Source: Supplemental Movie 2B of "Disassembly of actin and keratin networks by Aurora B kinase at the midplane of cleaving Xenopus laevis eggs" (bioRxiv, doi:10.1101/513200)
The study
The authors use actin-intact cytoplasmic extract from Xenopus laevis eggs, squashed about 20 µm thick between coverslips, to study how the cytoplasm is organised before cleavage. Calcium is added to trigger exit from mitosis into interphase, and beads coated with anti-AURKA antibody act as microtubule organising centres from which asters are nucleated. There are no intact cells in the field.

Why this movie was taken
It is the drug-treated reaction, run in parallel with an untreated control. The extract contains 40 µM barasertib, a selective inhibitor of Aurora kinase B (AURKB), the kinase subunit of the Chromosomal Passenger Complex (CPC). Cyan: microtubules (Tau peptide-mCherry). Red: CPC (Alexa 647-labelled anti-INCENP antibody). F-actin was also labelled but is not shown here. Single panel, wide-field fluorescence, 20x objective, 18-20 °C. The label gives 8-48 min; time zero is when the reaction was squashed and warmed. 30 frames; the frame interval is not stated. Scale bar 200 µm.

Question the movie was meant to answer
With AURKB inhibited, how do the microtubule asters behave over time, and where, if anywhere, is the CPC found?

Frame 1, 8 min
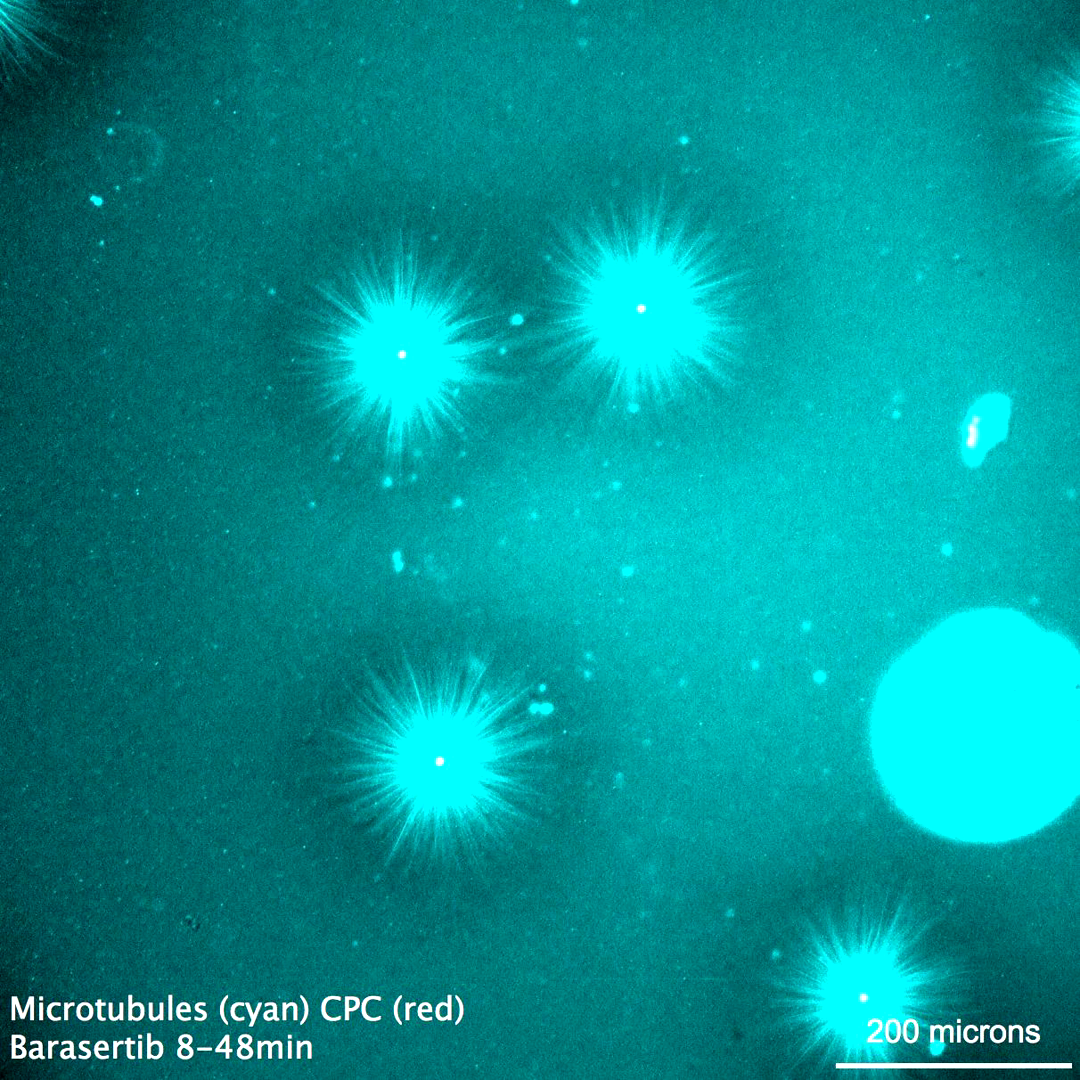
The asters here are early, separate and still expanding into unoccupied cytoplasm. Each AURKA-antibody bead acts as a stand-in centrosome, with microtubules radiating roughly 90 µm from it. The Tau probe signal saturates around the beads and resolves into separate bundles or rays at the periphery, where microtubule density falls. Darker cytoplasm around the asters probably reflects local depletion of soluble probe. The two nearest beads sit about 200 µm apart, so their outermost rays are close to meeting, but no boundary has formed between them.

In frog eggs, calcium-triggered mitotic exit lets asters grow to hundreds of micrometres. Where neighbours meet, their plus ends overlap antiparallel, and the CPC (INCENP, Survivin, Borealin and AURKB) normally concentrates there with PRC1 and Kif4A. This keeps the asters distinct and marks where the furrow will be positioned. AURKB activity promotes the CPC's own recruitment, so barasertib tests whether that boundary can form without the kinase.

For now, INCENP signal is evident only at the bead centres and on one bright aggregate, with none visible along microtubules or between asters. The bead signal could be antibody sticking to the bead or bead fluorescence, so it isn't evidence of functional CPC. With the asters barely in contact, absence between them is not yet a drug effect.

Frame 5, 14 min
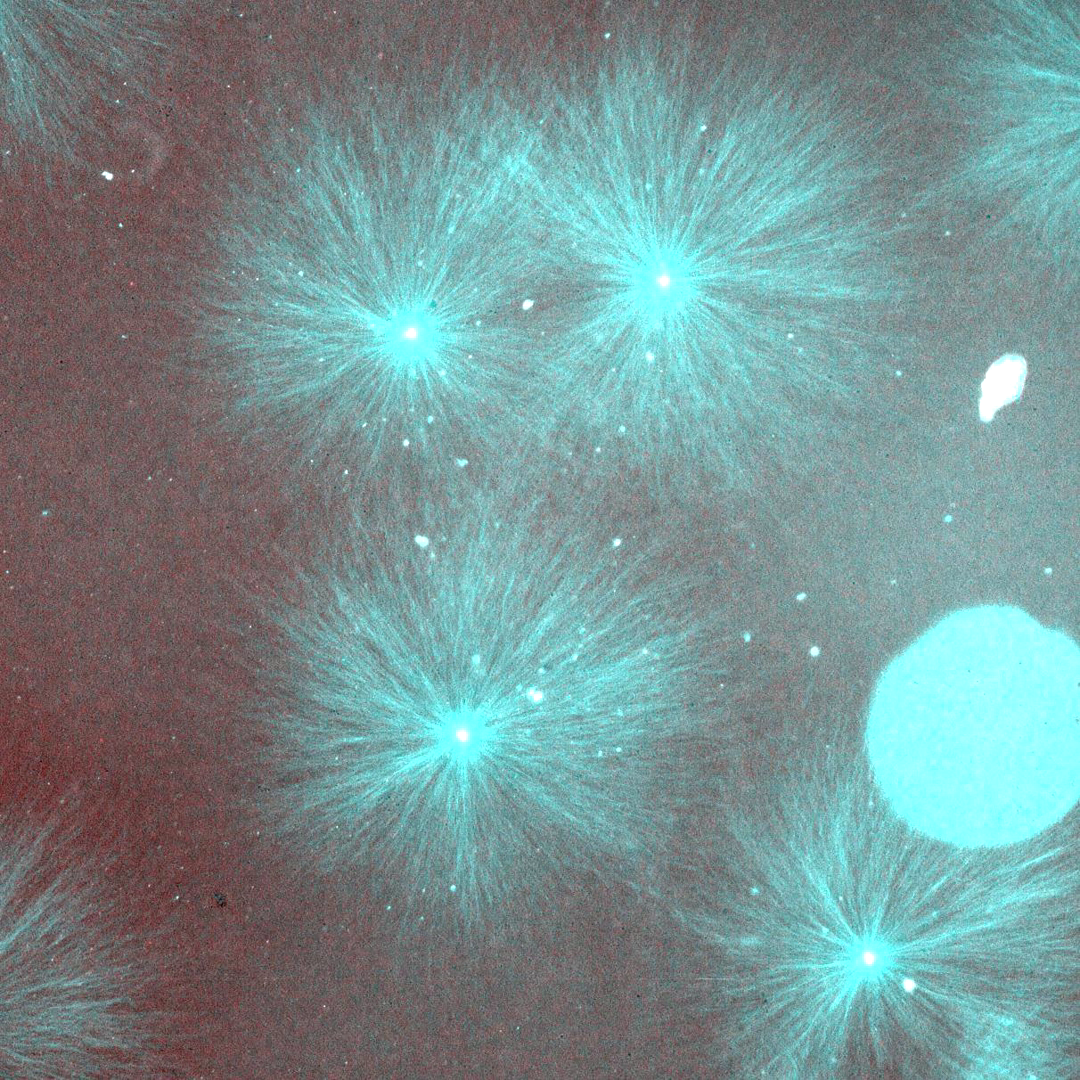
The asters have switched to fast interphase-style expansion, roughly doubling in radius to about 180 µm, with the quickest advance after 11 min. Their edges then move at roughly 20 µm/min, close to untreated asters in other egg-extract work [PMC5207775], so AURKB activity is evidently not needed for this growth. Their outer cytoplasm stays filled with microtubules while the dense cores shrink to small foci around the beads. Radial spreading alone should thin the periphery, so new microtubules are probably nucleating away from the bead, as that work infers.

The upper pair has been in contact since about 11–12 min, and microtubules now meet or cross above the line joining the beads. Directly between the beads microtubules are sparser, which could be early pruning or simply redistribution, so it is too soon to call this a stable boundary or free interpenetration.

A faint INCENP halo covers the dense cores at 9–11 min and fades by about 12 min as the cores thin; weak microtubule binding or spill-over from the strong microtubule signal could explain it. INCENP forms no band where asters meet, whereas the parallel untreated reaction already shows lines at 12–14 min. That fits failed CPC recruitment, though contact here is recent. The diffuse haze became visible with a display change after 8 min; it is probably soluble antibody and background that the first frame hid.

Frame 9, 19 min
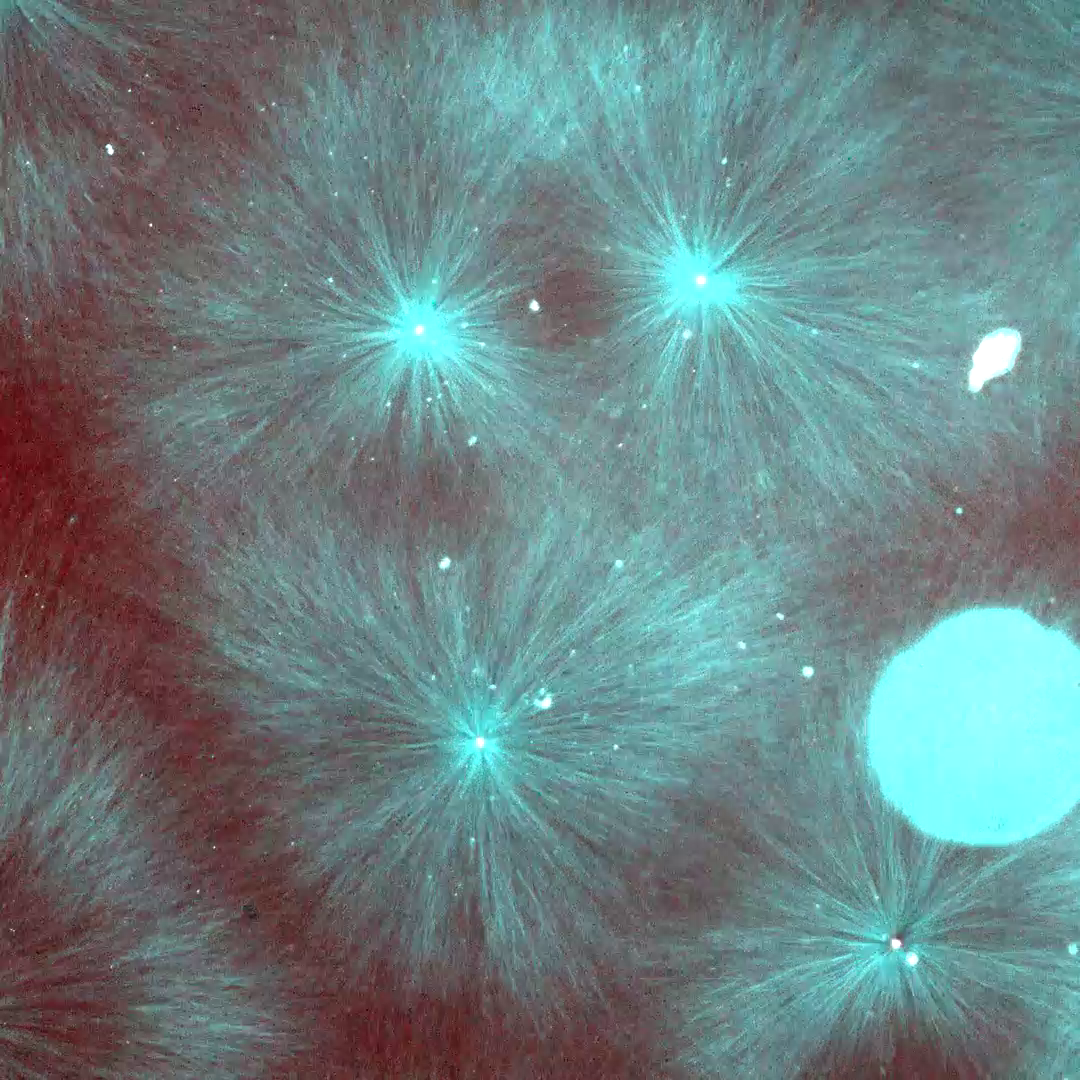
The asters have gone from isolated growth to interacting as neighbours, and without AURKB activity they build no continuous boundary. The upper-right and lower asters make contact at about 15–16 min. By 19 min their peripheral microtubules form a nearly continuous field, suggesting interpenetration, although wide-field imaging cannot resolve polarity. Free margins advance most before about 16 min and stall by 18–19 min.

Inward transport has already begun. Many small particles near the beads approach them at about 3–4 µm/min, and the upper-right bead and the bright aggregate close on each other at about 8 µm/min. Dynein moves organelles inward at growing aster edges in other extract work [PMC7759381]; here the motor is a guess.

The upper pair is more complex: microtubules cross in a dense meshwork above the beads, while the sparse patch between them deepens, and a second sparse patch appears between the upper-left and lower asters. Some local loss looks real, perhaps through residual antiparallel pruning or outward microtubule transport. The two upper beads also separate by roughly 10%, mostly because the right one moves, toward the aggregate. Around the lower-right bead the core has thinned, probably through microtubule release or reduced nucleation there.

INCENP still forms no line at any contact. Its haze is nearly even across asters and gaps, with a slight dip around the lower bead; it looks stronger where microtubules are sparse only because little microtubule signal overlies it. Soluble antibody and uneven background explain it better than CPC recruitment.

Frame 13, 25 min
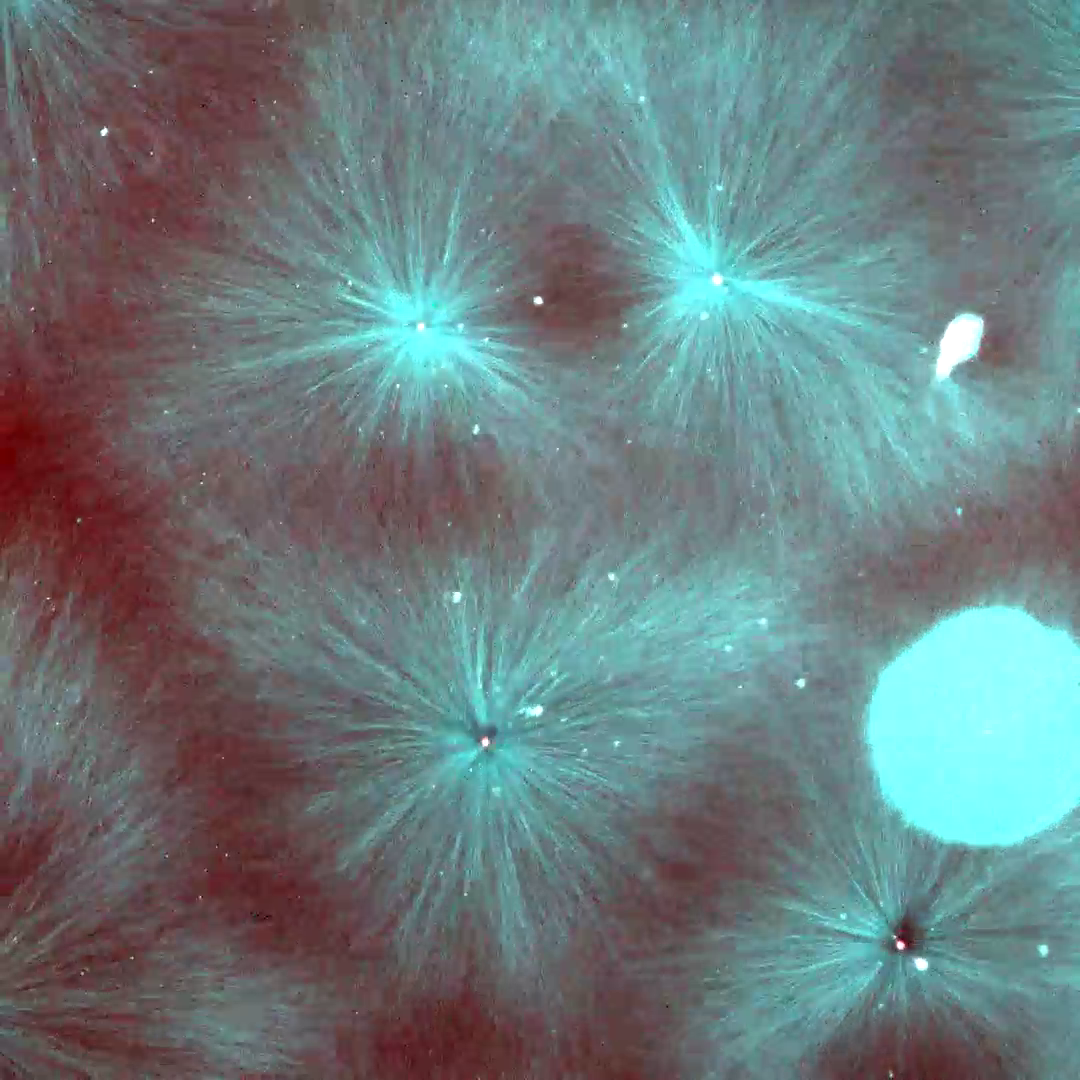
The asters have stopped expanding and are now drawing in and reorganising. Free margins slip back, by roughly 20–35 µm since 19 min, while interior microtubules gather into coarser bundles; the upper-right aster becomes lopsided, with thick sectors on opposite sides of its bead. The bright aggregate and the upper-right bead keep closing at about 8 µm/min, and several small particles move inward at about 3–5 µm/min, too slow for free dynein runs. More likely, dynein pulling or actomyosin contraction draws the linked cytoplasm inward; both act on asters in other egg-extract work [PMC7759381], and F-actin isn't shown here to distinguish them.

Around the lower bead the core thins from 20 min and is a small hollow by 25 min, while the lower-right hollow enlarges. Microtubules are probably being released or no longer nucleated there, with inhibitor action on AURKA a possible contributor. The INCENP haze had begun to dip around the lower bead before this hollow opened, so something may be accumulating there and displacing soluble probe.

Microtubules also thin between the upper pair and the lower aster, so the continuous field I described at 19 min wasn't stable. INCENP still forms no line at any contact, so this thinning is not evidence of a CPC boundary.

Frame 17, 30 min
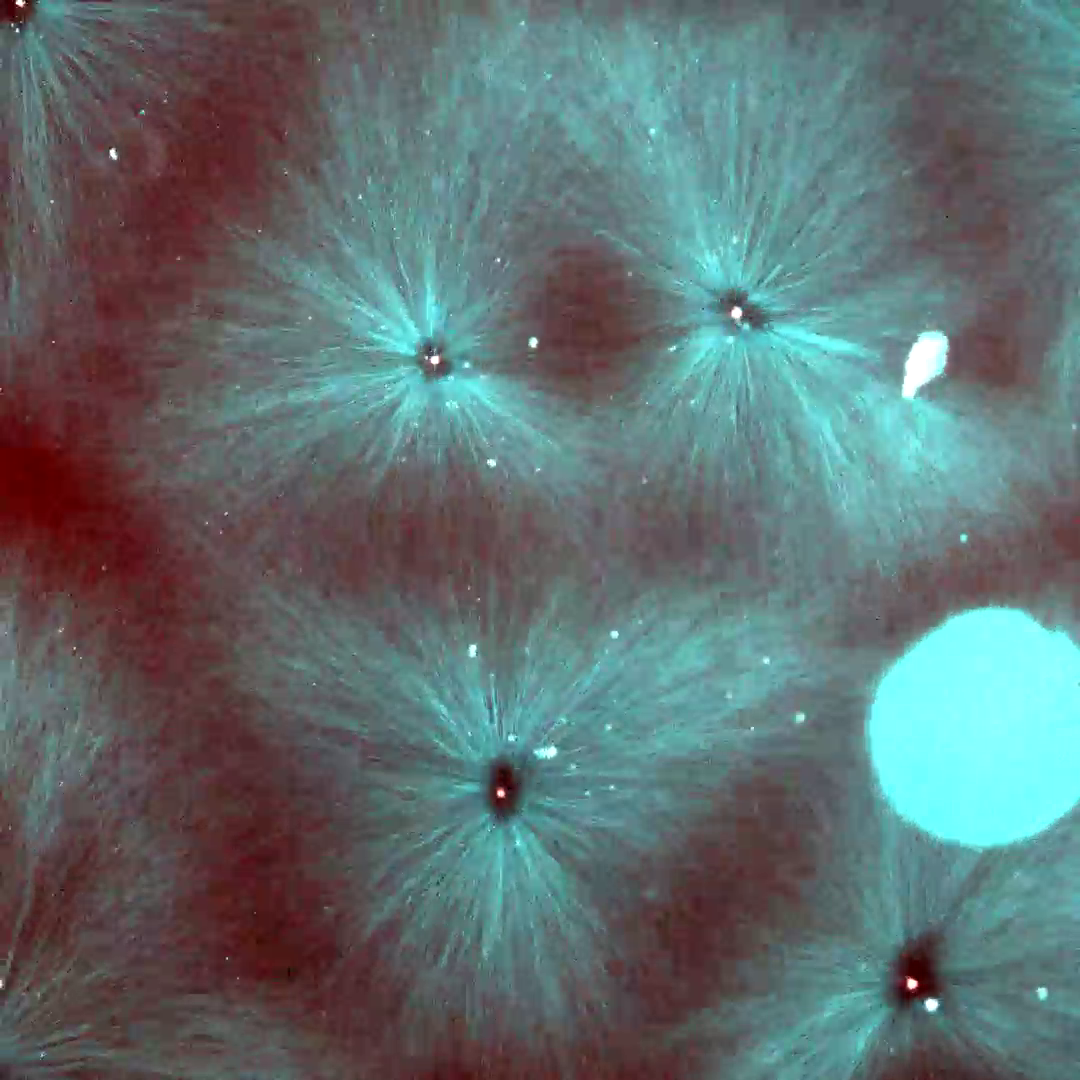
The asters are coming loose from their nucleating beads while keeping their radial order. Hollows open around the upper-right bead at about 27 min and the upper-left by 29 min, and the two older ones enlarge. Every bead in clear view now sits in a microtubule-poor pocket, so the arrays are probably held by crosslinking and nucleation away from the bead. Microtubule release, loss of bead nucleation or off-target AURKA inhibition could all cause this.

Beads and particles also shift together, tens of µm past the stationary round inclusion, so bulk flow is superimposed. Relative to its bead, though, the bright aggregate still moves inward at roughly 8–9 µm/min, supporting continued local pulling or contraction, while most small particles now approach their beads slowly or not at all.

Gaps widen between the upper pair and above the lower aster, whose array splits into lobes. INCENP forms no line there. Its haze is lower inside the bead hollows than around them, and no higher in the gaps than over the asters, so the gaps look INCENP-tinted only because microtubule signal has gone. Contraction and microtubule loss explain this separation better than a CPC boundary, while microtubules still mingle above the upper pair.

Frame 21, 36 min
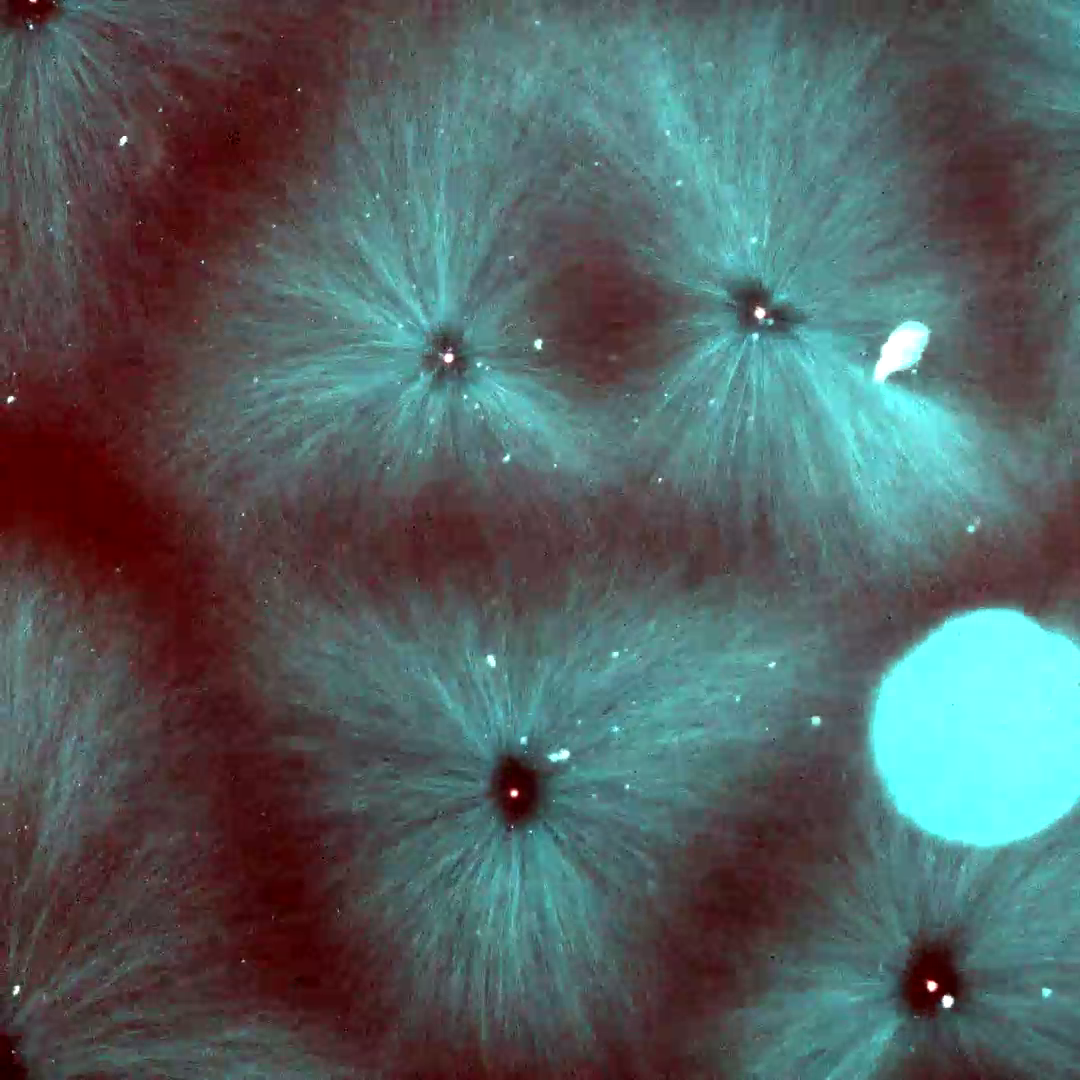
The asters keep hollowing out and pulling apart, more slowly now. Pockets around all the clearly visible beads widen by several µm, yet surrounding microtubules stay radial, so crosslinking and nucleation away from the bead probably still hold the arrays together. The INCENP haze is also dimmer inside the pockets than around them, most strongly at the lower beads. Accumulated organelles may be excluding both probes: in other extract work they displace a soluble dye within about 50 µm of the bead, but only by about 10% [PMC7759381], so real microtubule loss is probably needed too. No membrane marker tests this.

Shared drift has largely eased, but the aggregate closes on the upper-right bead at about 7–8 µm/min. Smaller particles move inward more slowly or barely at all, so pulling persists unevenly. Microtubules beside the aggregate compact into a dense sector, over which the INCENP haze is slightly brighter.

Gaps between the upper pair and above the lower aster clear further, while microtubules remain continuous above the pair. The haze now fades faster in these gaps than over the asters; weak microtubule binding, spill-over of microtubule signal or exclusion could cause this, and none makes a boundary. INCENP forms no line even at this late stage, so separation still looks like contraction and microtubule loss without detectable CPC recruitment.

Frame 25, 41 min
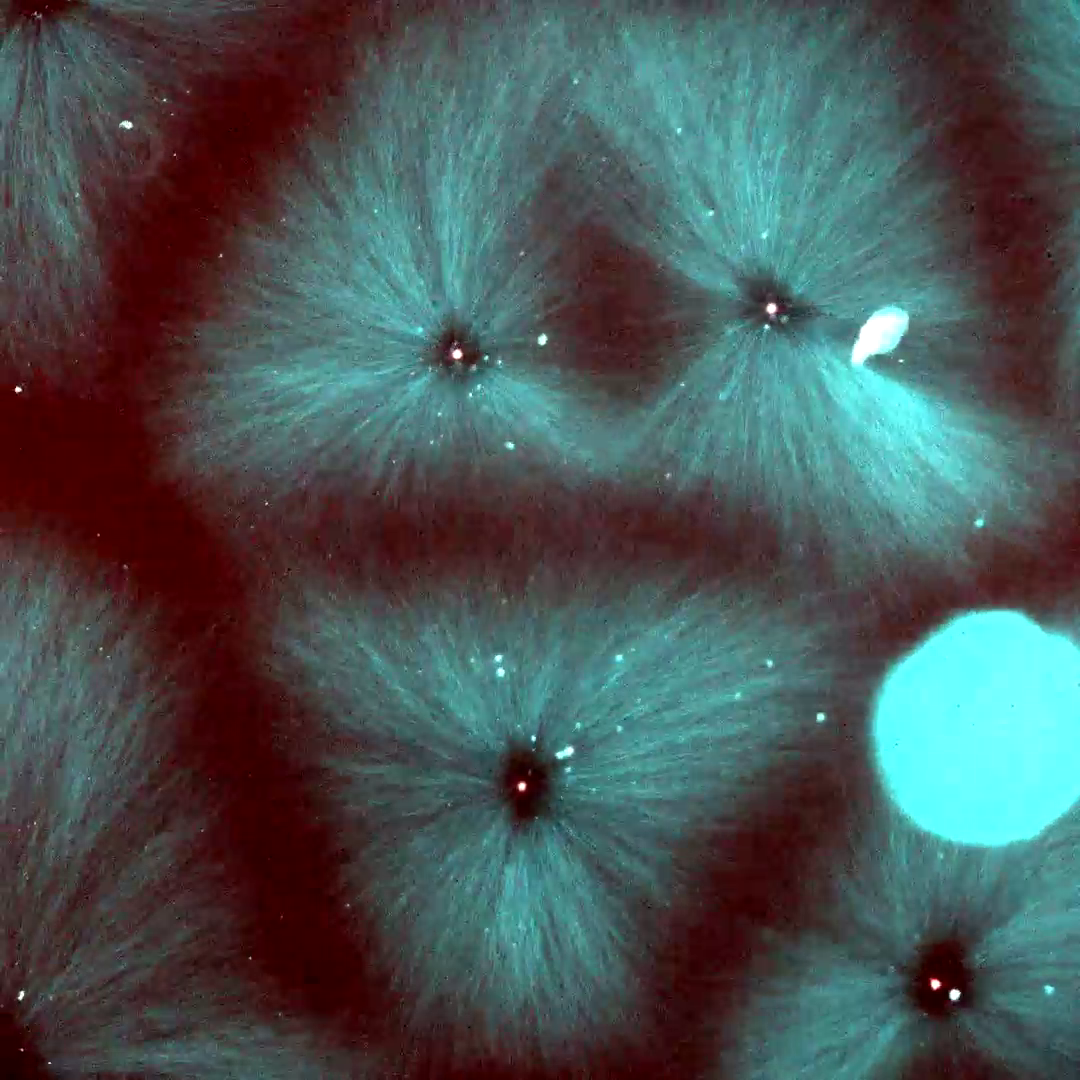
The asters barely move now, but the clearings between them keep deepening, and the upper pair looks like two linked arrays around a cleared pocket. The gap between their beads darkens and extends upward, thinning the meshwork above it, where I had called the microtubules continuous. Below it, microtubules from both asters converge and curve into a bridge, which stands out mainly because cytoplasm on both sides of it clears. Crosslinkers that don't need AURKB may hold it, though polarity can't be resolved. Bead spacing barely changes, so the clearing needs local microtubule loss or sideways gathering, not asters moving apart.

The bead hollows widen only by a few µm. The aggregate still closes on the upper-right bead, at about 5 µm/min, slower than before, while shared drift is small. Contraction is probably waning, yet microtubules remain radial and plentiful.

INCENP forms no line in the thinning meshwork, the bridge or the gap above the lower aster. Its haze dims broadly, more likely through bleaching or display scaling than CPC loss, and dims most in the gaps, leaving a weak pattern that follows the microtubules. This is the opposite of a boundary signal, so the sharper aster edges need not mean a new CPC boundary.

